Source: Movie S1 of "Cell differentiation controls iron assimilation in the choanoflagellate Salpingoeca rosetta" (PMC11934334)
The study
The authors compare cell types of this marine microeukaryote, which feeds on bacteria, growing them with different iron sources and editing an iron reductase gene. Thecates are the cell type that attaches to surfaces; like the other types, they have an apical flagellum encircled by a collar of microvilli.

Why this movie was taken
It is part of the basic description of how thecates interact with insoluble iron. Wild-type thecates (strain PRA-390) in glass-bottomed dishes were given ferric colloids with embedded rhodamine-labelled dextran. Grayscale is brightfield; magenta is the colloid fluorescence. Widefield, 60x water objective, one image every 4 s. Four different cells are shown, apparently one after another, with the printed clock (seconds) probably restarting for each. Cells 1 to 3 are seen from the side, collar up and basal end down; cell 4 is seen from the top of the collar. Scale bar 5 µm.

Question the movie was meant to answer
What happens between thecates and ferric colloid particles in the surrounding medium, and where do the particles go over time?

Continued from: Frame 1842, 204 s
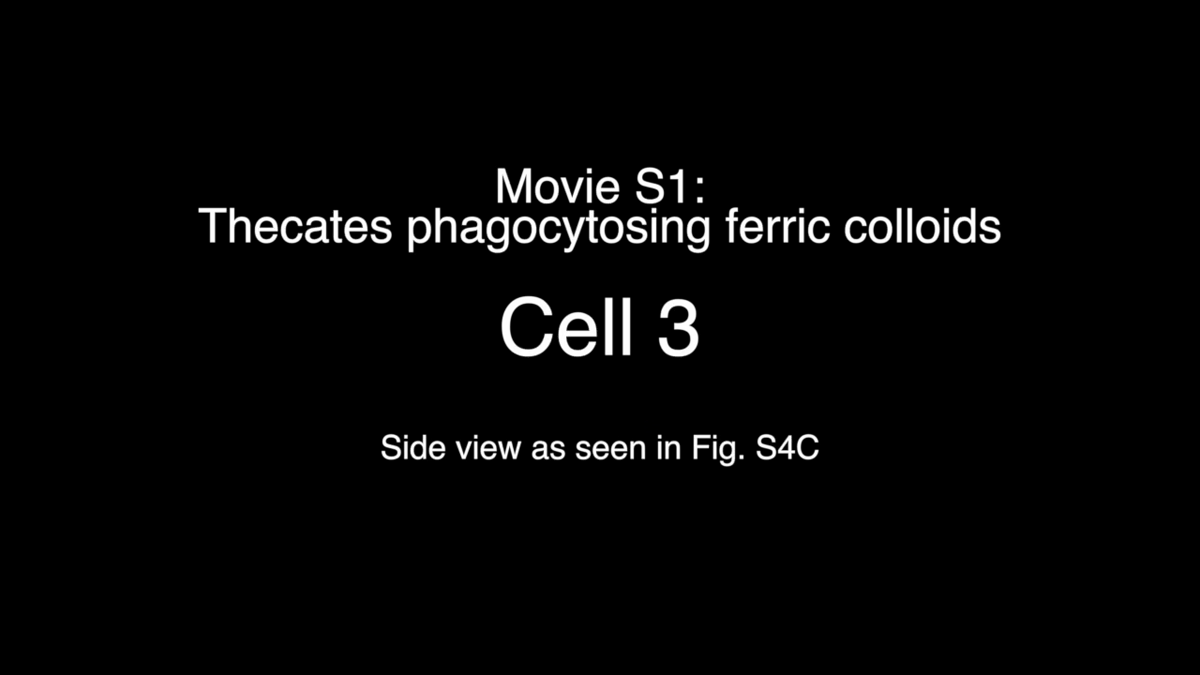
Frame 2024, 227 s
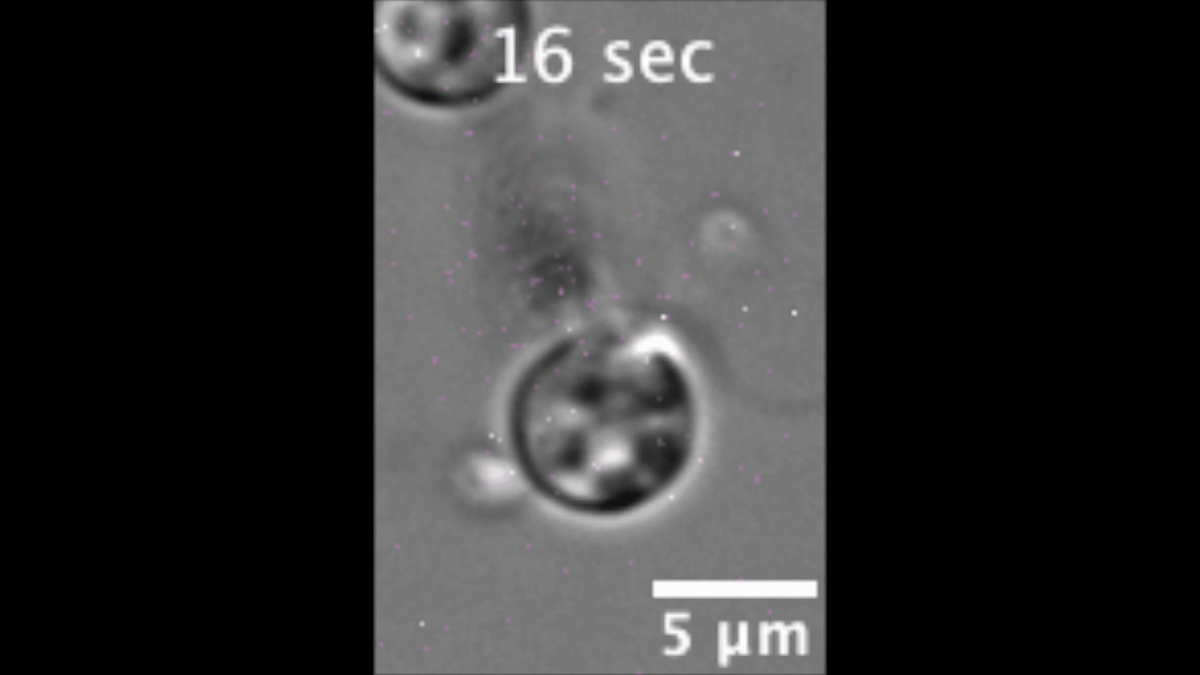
The third thecate starts with almost no detectable colloid inside, which makes it the cleanest test so far. At 16 s on its own clock, rhodamine over the cell body amounts to scattered specks like those in the surrounding medium, without the basal cluster seen in cells 1 and 2. The cell nevertheless holds several dark and bright rounded bodies, probably food vacuoles with other contents and organelles, so a dark body alone does not indicate swallowed colloid.

A bright, curved process rises from one apical shoulder, like the fingers at the collar base in the earlier cells. It lacks distinct rhodamine and could be a phagocytic extension already active without colloid, or an item being captured. Just above the apex is a blurred dark mass where rhodamine specks are somewhat denser, possibly colloid out of focus near the collar, though the collar itself is hard to make out. The unlabelled body touching the basal flank is probably a bacterium or debris. No capture can be judged yet.

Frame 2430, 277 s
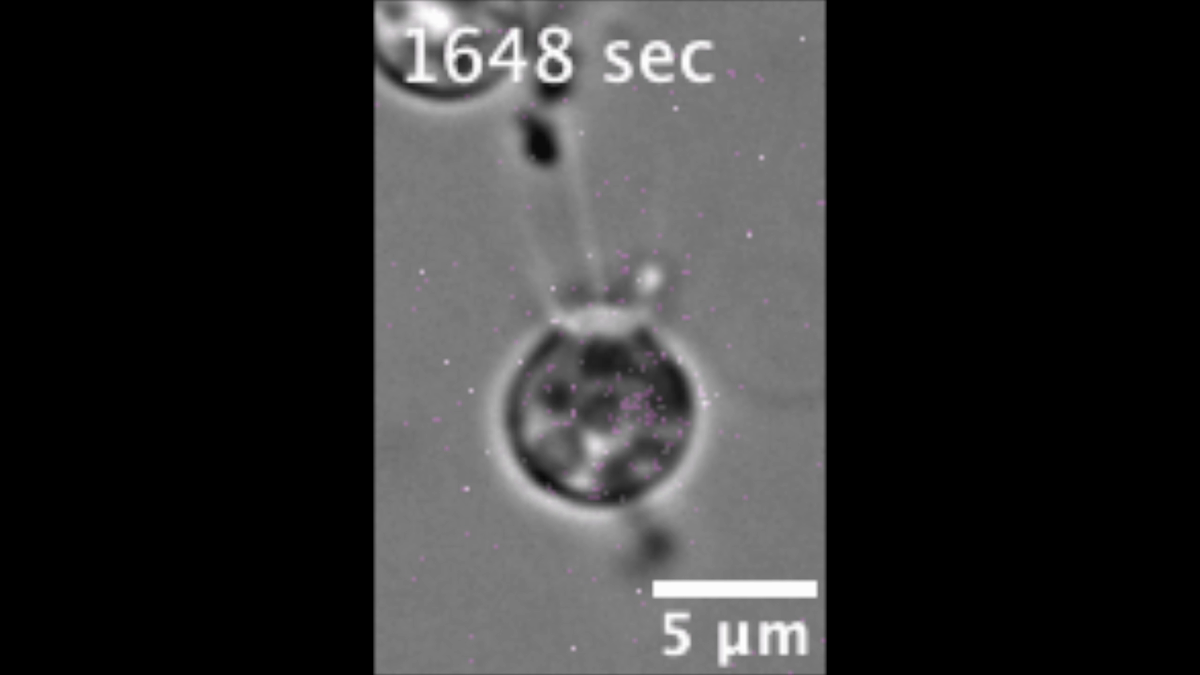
The third thecate abruptly gains internal rhodamine, probably by taking up colloid above or below the plane of focus. Its cytoplasm shows no more than the medium through 1456 s. At 1480 s rhodamine appears among the dark bodies of the apical half, peaks at 1504 s, is still strong at 1528 s, then fades several-fold by 1552 s, leaving a loose cluster mid-cell toward one flank at 1648 s. The signal stops at the cell outline, with the medium on either side staying dark, which favours colloid in the cell over a diffuse cloud passing by. A large labelled mass sweeps past the basal end at 1504 s and may add to that peak. No particle is seen crossing the surface, and colloid resting on the cell's near or far face would look similar; the authors' legend also places this cell's ingestion out of focus.

The source is unclear. A strongly labelled particle sits over the apex at about 280-376 s; the dark clump farther up the collar from about 424 s lacks clear rhodamine and may not be the same object. A diffuse labelled mass lies alongside the collar at 1384-1408 s, shortly before the rise.

Unlabelled rods, probably bacteria, are handled too. One lies free near the shoulder at 280 s, attaches, shortens at about 710 s and is gone by 736 s, as engulfment would predict; others string along the collar at 904-1048 s.

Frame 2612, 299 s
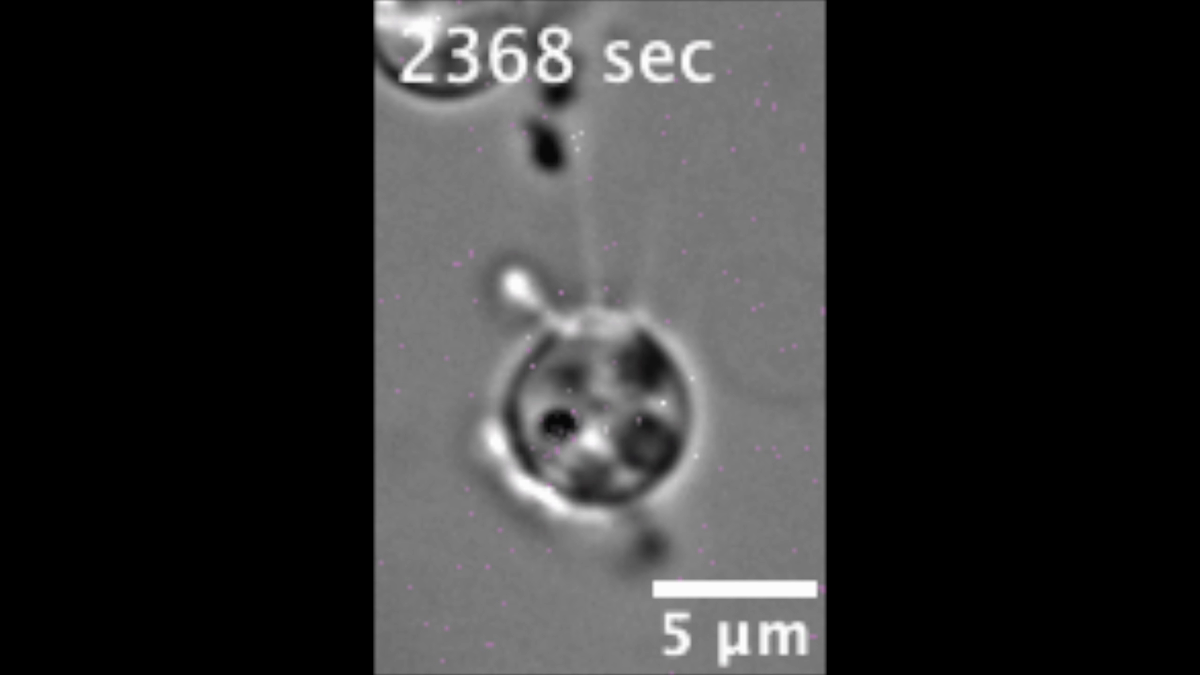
The third thecate works on a ferric colloid at its collar base and shoulder for about five minutes and may take in a small part of it. A labelled mass spreads over the collar base from 1720 s, moves to one shoulder by 1864 s and overlaps it until 2008 s, where the dark cell edge is interrupted, as if membrane were folding around it. A weak rhodamine cluster appears mid-cell at 1936-1960 s, and by 1984 s a very dark body less than 1 µm across, not evident before, stands near the opposite flank. It then crosses the cytoplasm to the other side by 2368 s. The timing fits a fragment entering and travelling in a food vacuole, but its rhodamine is weak and no crossing is seen.

The shoulder mass is out of view at 2032-2080 s. A labelled particle is back on the shoulder at 2104 s, clearly outside the flank at 2128-2152 s, on the shoulder again at 2224 s and gone by 2248 s. It could be the same mass rolling over the cell surface, a failed engulfment, or a second particle, since a large blurred cloud of colloid also passes at 2176-2200 s. Diffuse internal rhodamine is back near background by 2248 s.

The knobbed process at the collar base at 2368 s and the rod-like body lying along the basal flank from about 2056 s, perhaps a bacterium, are unlabelled.

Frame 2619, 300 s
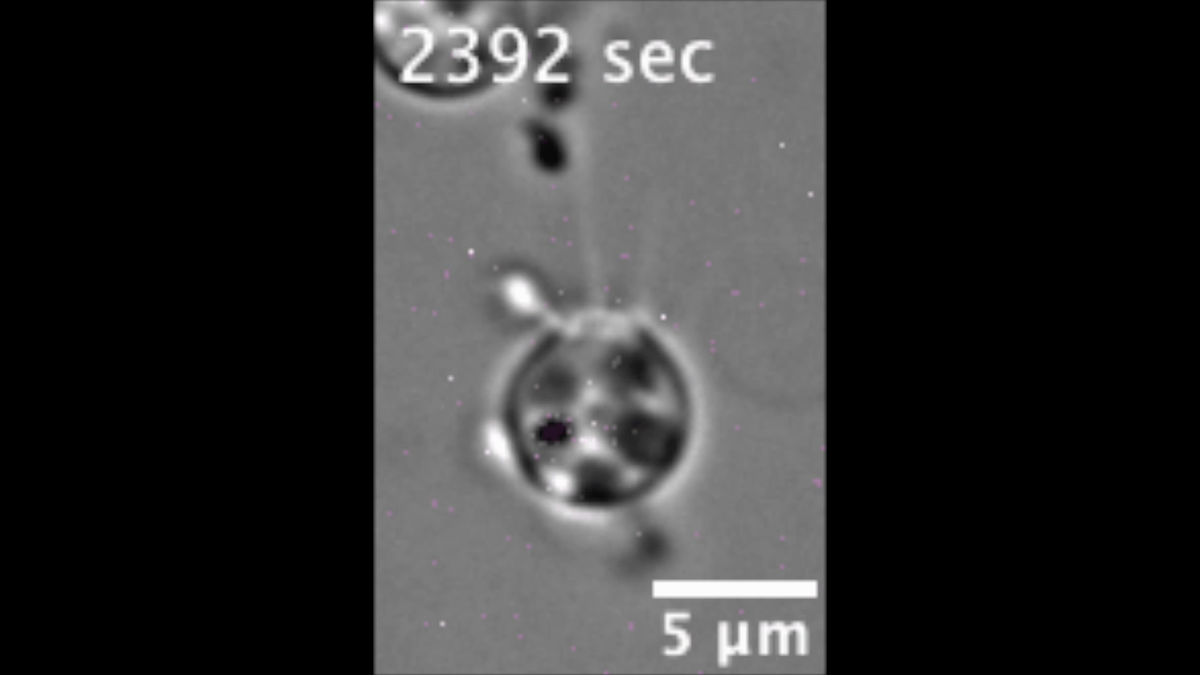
The third thecate keeps its cytoplasm and surface moving but takes up no recognisable new colloid in these 24 s. The very dark body, probably a vacuole, shifts a few tenths of a micrometre toward the base and flank. A faint, even rhodamine tint now fills it. The equally dark clump out on the collar shows almost no such tint in the same frame, so camera background alone is an unlikely cause; a little labelled colloid inside this vacuole is the better reading, though it rests largely on one frame.

The rod-like body on the basal flank loses its middle stretch, leaving a short bright piece on the flank and a thin band under the base. A bright body stands out just inside the cell edge at that gap. Entry there is possible, but a weaker bright spot already lay close by, so a vesicle coming into focus as the rod shifts is likelier. The knobbed process at the collar base persists on its thin stalk without distinct rhodamine, neither retracting nor drawing anything in.

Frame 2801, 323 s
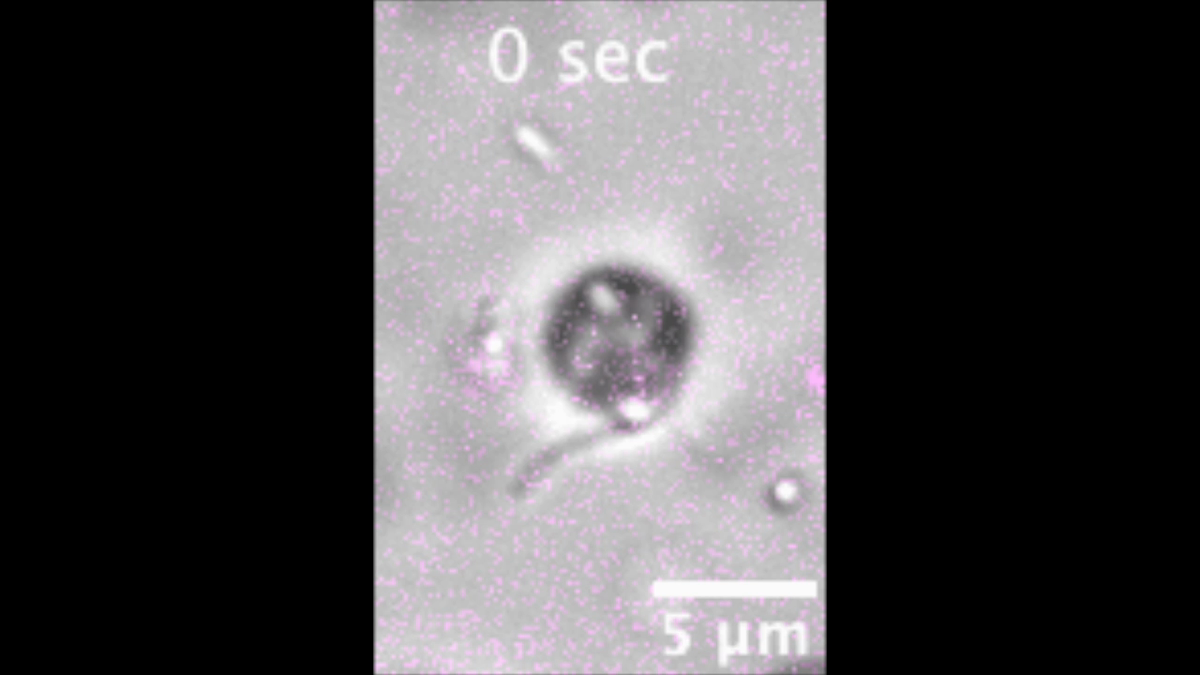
The fourth thecate is seen down its collar axis, a view that can show from which side of the collar ring particles arrive, though entry along the line of sight will be harder to judge. At 0 s the collar is not resolved, so the focus is probably on the cell body.

Loose rhodamine patches surround a bright body about 1.5 µm outside the cell. They may be colloid held on the flaring collar or simply suspended nearby. Rhodamine specks over the cell seem slightly denser in the half nearest a bright body at its edge. The speckled background is much heavier than in cell 3, so this weak signal does not establish swallowed colloid.

From that edge a curved, unlabelled process reaches several micrometres outward. It could be a phagocytic extension, but an attached rod-shaped bacterium or a slow or stationary flagellum is also possible. Cells 1 and 2 have each shown a particle entering at the collar base and cell 3 probable uptake out of focus, so this cell tests whether the route also holds when viewed along the collar axis.

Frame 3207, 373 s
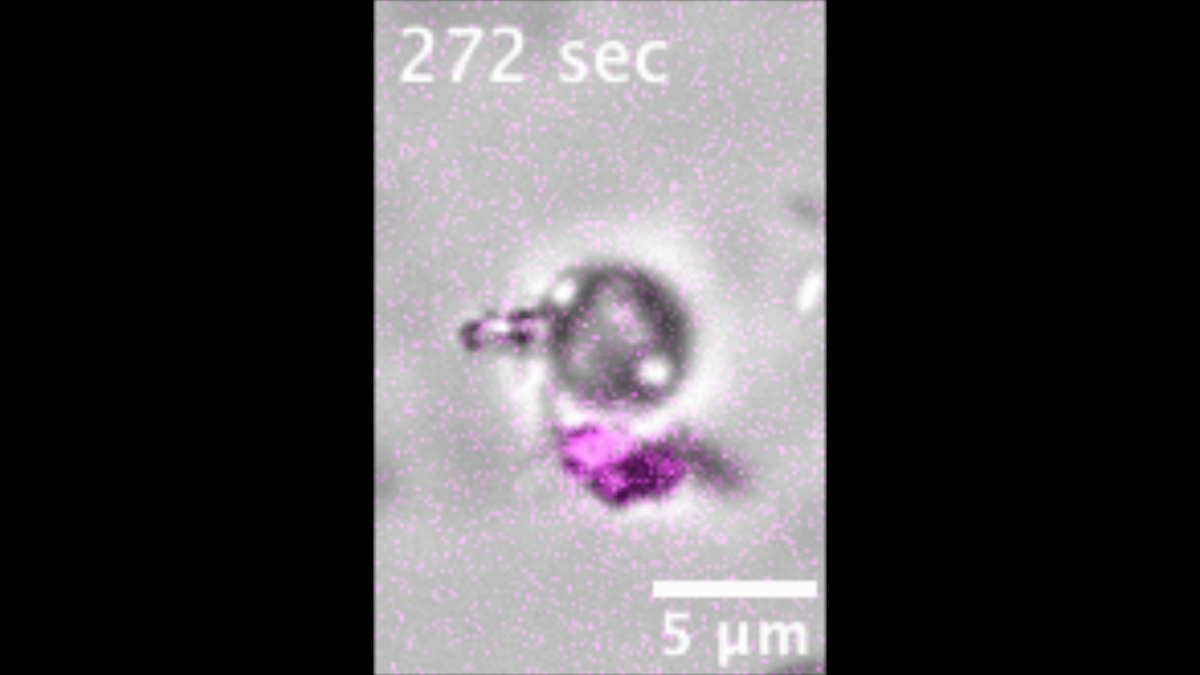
The fourth thecate gathers ferric colloid on two sides of its collar region within five minutes, but shows no clear uptake. A ragged, rhodamine-positive aggregate nearly as long as the cell is wide approaches from about 12 s, lies alongside by 28 s and stays through 272 s, compacting and rearranging. Such retention fits adhesion to the collar, helped by the feeding current, although contact with microvilli is not resolved.

On another flank a knobbed item 2-3 µm long, with weak rhodamine, appears within seconds at about 196 s and stays attached end-on. It is probably a small colloid, alone or with a bacterium, held on the collar, though a phagocytic extension carrying material is possible. A separate dark, blurred mass hovers a few micrometres away from about 60 s, swings against the same flank at 220 s, slides past at 228 s and is gone by 232 s, leaving the knobbed item in place. So the cell keeps the small item while the larger one slips off.

The bright body at the cell edge at 0 s may have become the one just inside by 24-52 s, suggesting engulfment of an unlabelled item, though a shifting vacuole is possible. Rhodamine over the cell rises modestly once the aggregate is alongside, which its glow could explain.

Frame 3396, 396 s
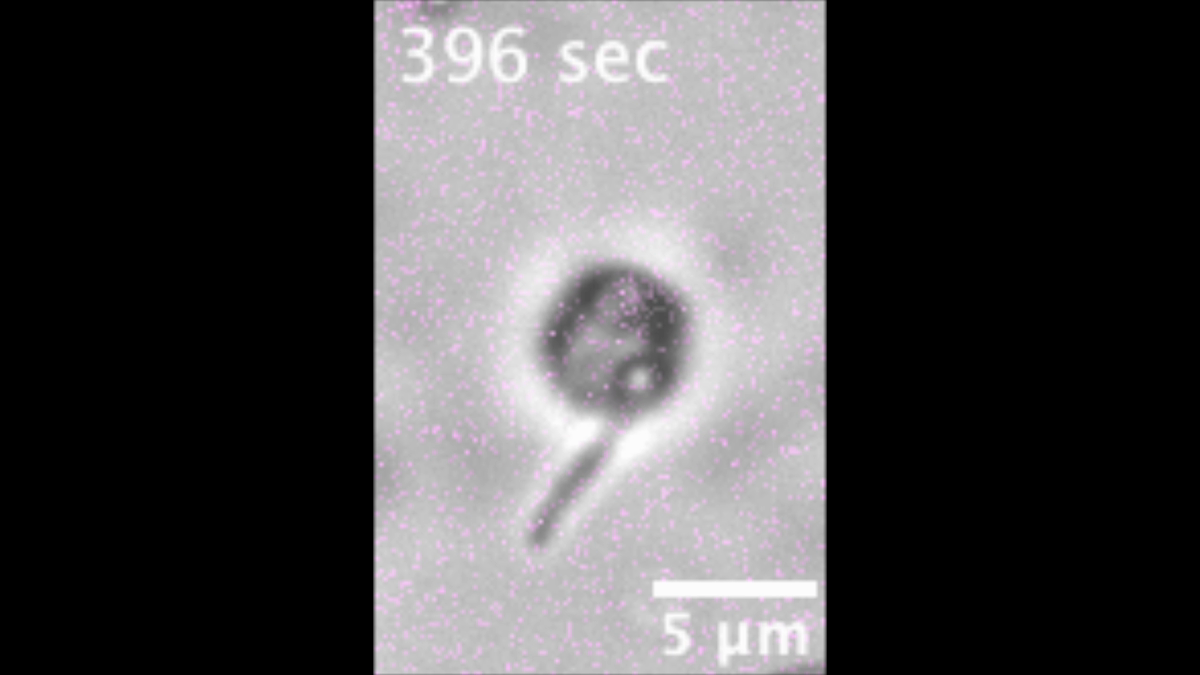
The fourth thecate loses its large ferric aggregate but engulfs the small, weakly labelled item on its other flank. The aggregate loosens at 312-316 s and is gone by 320 s. Such abrupt loss fits weak attachment or flow carrying it off, not swallowing of a mass nearly as long as the cell is wide. The rhodamine over the cell halves in the same moment, so most of the earlier signal there was glow.

The knobbed item stays on its flank, turning between end-on and lengthwise. At 368-372 s it is joined to the cell by a dark neck, at 376 s it is drawn to the margin, at 380 s it is spread as a crescent within a bulging cell outline, and by 384 s the outline is smooth, with a small rhodamine patch just inside. This is phagocytosis completed in about 12 s, matching entry beside the collar base in the side views. The patch is no longer visible from 388 s, perhaps because the item moved out of focus, so retention is not shown before filming ends.

An unlabelled rod about 4 µm long, partly hidden by the aggregate until it leaves, remains attached at the cell edge. It lies where the curved process was at 0 s and may be the same. It could be a bacterium or a cell process; it has not been engulfed.

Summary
The thecate's beating flagellum, known from other work but not resolved here, draws water through its collar. Ferric colloids lodge on the collar, are held for minutes near its base, then are engulfed there quickly and carried into the cell. By each cell's own clock:

- Cell 1 held a rhodamine-positive colloid on its collar from 404-428 s. It sat in the shoulder at 1120 s and was gone from the surface at 1144 s. Internal rhodamine rose more than twentyfold by about 1345 s, stayed high to about 2170 s, fell to background around 2370-3030 s and was weakly present beside a dark body until 3272 s.
- Cell 2 held a particle about 2 µm long until 1020 s. It crossed the shoulder at 1036 s, was inside at 1052 s and near the base by 1084 s, where dark material and rhodamine remained. A cell-sized aggregate arrived around 1148-1164 s and was still outside at 1596 s.
- Cell 3 gained internal rhodamine abruptly at 1480-1528 s with no entry in the focal plane. It later worked on colloid at its collar base and shoulder (1720-2008 s), while a very dark, weakly labelled body appeared inside; a labelled particle was still outside at 2128 s.
- Cell 4 held an aggregate from 28 s and lost it at 316-320 s. A small, weakly labelled item held from 196 s was engulfed at 372-384 s.

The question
The movie answers it. Small ferric colloids meet the collar, stay on it, and enter beside its base by phagocytosis. Entry is seen in cell 1 (1100-1144 s), cell 2 (1020-1068 s) and cell 4 (372-384 s), and is probable but out of focus in cell 3, as the authors' legend also says. Afterward the colloid moves through the cytoplasm, often basally, probably in food vacuoles; S. rosetta food vacuoles are basal in electron microscopy (PMC6481868). Retention is shown for about 36 minutes in cell 1, although the signal was lost for part of that, and about nine minutes in cell 2; cell 4's record ends too soon. Large aggregates stayed outside. Cells 1 and 2 had faint internal signal at the start, so earlier uptake is possible. Rhodamine tracks dextran, so the movie cannot show iron dissolving or being absorbed.

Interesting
1. Colloids waited on the collar for about 11 minutes (cell 1), 14 minutes (cell 2) and 3 minutes (cell 4), then went in within about a minute. The slow step may be delivery to the collar base or a decision to engulf. Confident about the timing, unsure of the cause; three events only. Test: fast imaging with membrane and actin markers, comparing colloids, inert beads and bacteria.

2. Cell 1's internal rhodamine faded to background by about 2370 s, some 20 minutes after entry, then partly returned. Depth, bleaching, dispersal of dextran or digestion of the colloid could each contribute. Low confidence in the cause. Test: confocal z-stacks with a vacuole acidity dye, an iron-sensitive probe and a bleaching control.

3. Cell 2 swallowed a particle about 2 µm long, but cells 2 and 4 did not swallow aggregates near their own size, and cell 4's left within seconds. This could reflect a size limit, weak adhesion or active release. Confident about non-uptake of whole aggregates, unsure of the cause. Test: size-graded colloids and inert beads, scoring capture, retention and uptake in many cells.

